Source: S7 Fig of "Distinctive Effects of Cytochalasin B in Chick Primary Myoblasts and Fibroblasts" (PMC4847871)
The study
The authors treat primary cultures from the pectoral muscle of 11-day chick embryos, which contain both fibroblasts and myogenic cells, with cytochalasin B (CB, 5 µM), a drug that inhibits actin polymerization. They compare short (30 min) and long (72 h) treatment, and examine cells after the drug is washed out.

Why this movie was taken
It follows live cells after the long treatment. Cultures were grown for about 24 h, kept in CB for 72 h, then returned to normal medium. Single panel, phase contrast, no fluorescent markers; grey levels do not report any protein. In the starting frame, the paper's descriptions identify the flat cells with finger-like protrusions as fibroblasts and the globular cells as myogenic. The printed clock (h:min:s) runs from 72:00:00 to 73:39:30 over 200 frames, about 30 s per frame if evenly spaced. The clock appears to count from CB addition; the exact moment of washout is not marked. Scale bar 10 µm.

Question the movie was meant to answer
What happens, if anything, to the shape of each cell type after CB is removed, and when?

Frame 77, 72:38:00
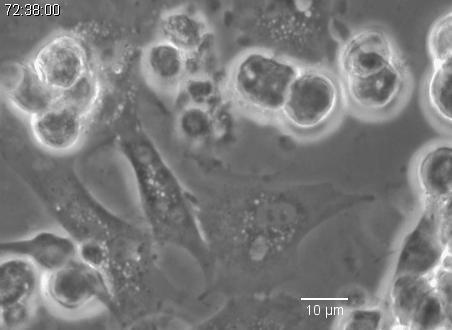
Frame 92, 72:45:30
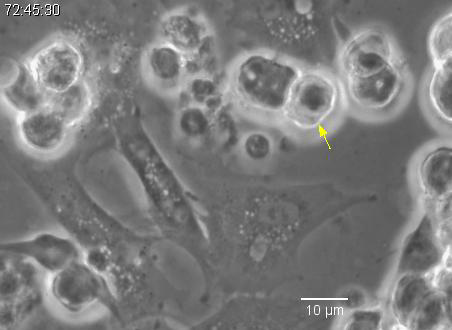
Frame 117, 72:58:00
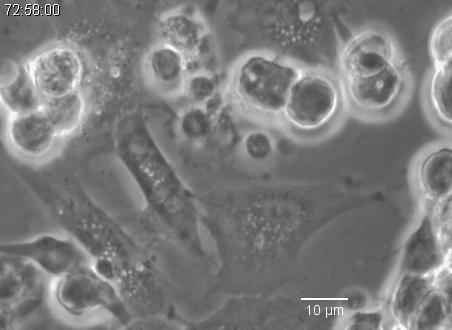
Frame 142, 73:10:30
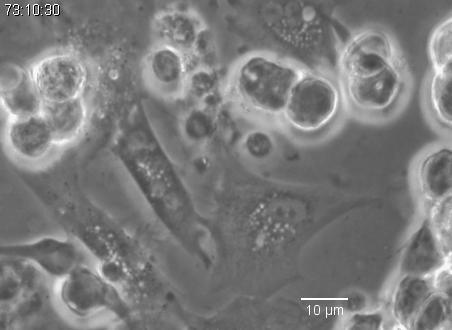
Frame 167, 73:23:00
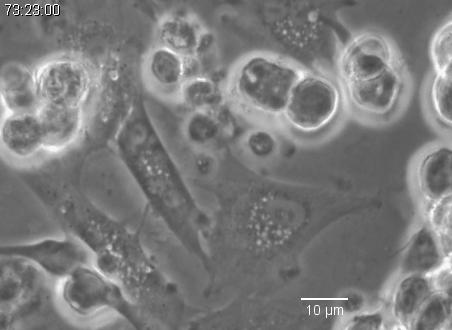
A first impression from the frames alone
A second globe pair appears to gain a long dark process. The pair has no obvious process at 72:00:00. A short dark stub is visible at its upper flank by about 72:31-72:36, is clear by 72:48, and in the last half hour forms a thick curved arm reaching toward a small bright body on the flat cell. This pair also twitches and becomes more angular. My notes treated the tailed globe as nearly unique. Inference: a second myogenic cell may be elongating or being tethered about half an hour into the movie. Alternative: a neighbouring cell sends its arm toward the pair.

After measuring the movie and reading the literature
Round muscle cell pair seems to extend a stub
During the first hour of the recovery movie, a short stub already present beside one ball-shaped muscle cell pair lengthens outward two- to threefold until it reaches a neighbouring flat cell, though it is not proven that the arm belongs to the ball-shaped pair.

After three days without a normal actin skeleton, chick muscle cells sit as globes beside flat fibroblasts. The question is whether one globe pair grows an arm during recovery.

An arm does lengthen, but its owner is not proven, and the test that could have joined it to the pair did not. When the pair contracts, the globe shifts 1.5-2 px while the arm moves no more than in quiet frames. A process glued to the dish would behave so; so would another cell underneath. Staining, a continuously drugged control movie and the washout time are lacking.

The first reader also dated it wrongly. With frames aligned to the pair, a stub sits in the halo from frame 1. Two measurements take visible length from about 14-16 px to 40-44 px, near 3 to 9 um, mostly between 72:20 and 73:07. They are imperfect: the early focus change moves the result by 6 px, the outer half is lost around frame 140, a ruffle merges near frame 102, and the arm is dark mainly against bright flanks, its inner part no darker than open substrate.

Direction is clearer. The globe end stays put; the narrow end moves away, crosses the fibroblast margin near frames 120-134 and stops beside the bright body. Growth from the fibroblast is unlikely.

Of six globes or pairs viewed closely, this one extends its stub, one other gains a tail, one already had a tail, and three show no clear growth. So this is no general rule for the muscle cells. Supporting ownership, fixed globes still in drug carry tapered arms: one with sarcomeric alpha-actinin (S6), one with tubulin and desmin (S3). Those same images make the finding ordinary, since such arms exist before washout.

The source paper, the nearest work opened, says muscle cells stay globular for 20 minutes and need about 24 hours to form elongated myotubes. It does not describe early arm growth in the passages read; Fig 8F shows the field unmarked. S9, a fixed recovery image, was not opened. What remains new is the timing and direction of one arm and one tail.

A side observation: the pair's strong contractions fall after frame 119-122, near the time of contact (7 of 82 frames against 0 of 93 before). It is one pair, and the cut followed inspection. The best account, about 60%, is re-extension of a residual muscle-cell process; its cause is untested.

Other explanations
1. Process of a separate cell lying under the pair, only its end emerging: about 20%. For: no movement with contractions. Against: taper and base at the globe flank; no body seen on the far side, not excluded by phase contrast.
2. Pre-existing process, or a gap between bright rims, revealed by changing halo and focus: about 13%. For: stub at frame 1, refocus at frame 23, core not darker than open substrate. Against: most lengthening comes with steady focus after frame 40, and the distal part lies over the fibroblast, outside the halo.
3. Fibroblast arm growing toward the pair: about 5%. Against: a bright rim separates stub and fibroblast in frames ~50-100 and the tip moves toward the fibroblast.
Remaining 2%: other.

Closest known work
Nearest opened: PMC4847871 (source paper, passages and figures): same movie; static arms on globes and slow elongation over about 24 h. Left as new: only the timing and outward direction of growth of one arm (plus one tail) in the first 100 min.
PMC8173222 (opened, CB passages): lists CB as inhibitor of fusion or differentiation; no recovery dynamics there.
PMC1971230 (not opened, abstract only): EB3 and microtubules in myoblast elongation; no CB washout.
PMC6127725 (not opened, abstract only): Drosophila myotube tip filopodia suppressed on attachment.
Older cytochalasin muscle papers were searched for and not returned, so absence from print is not established.

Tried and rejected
Growth from nothing at frame 63: rejected, stub present at frame 1. Segmentation alone as length record: rejected for frames ~137-146 and the frame 102 merge; path trace used alongside. Contractions as proof of joining: came out without arm movement, so they support no joining or tether. Tethering: rejected. Absolute darkness as proof of a thick arm: rejected, since the proximal core matches open substrate. Contact triggering contraction: not claimed, n = 1.

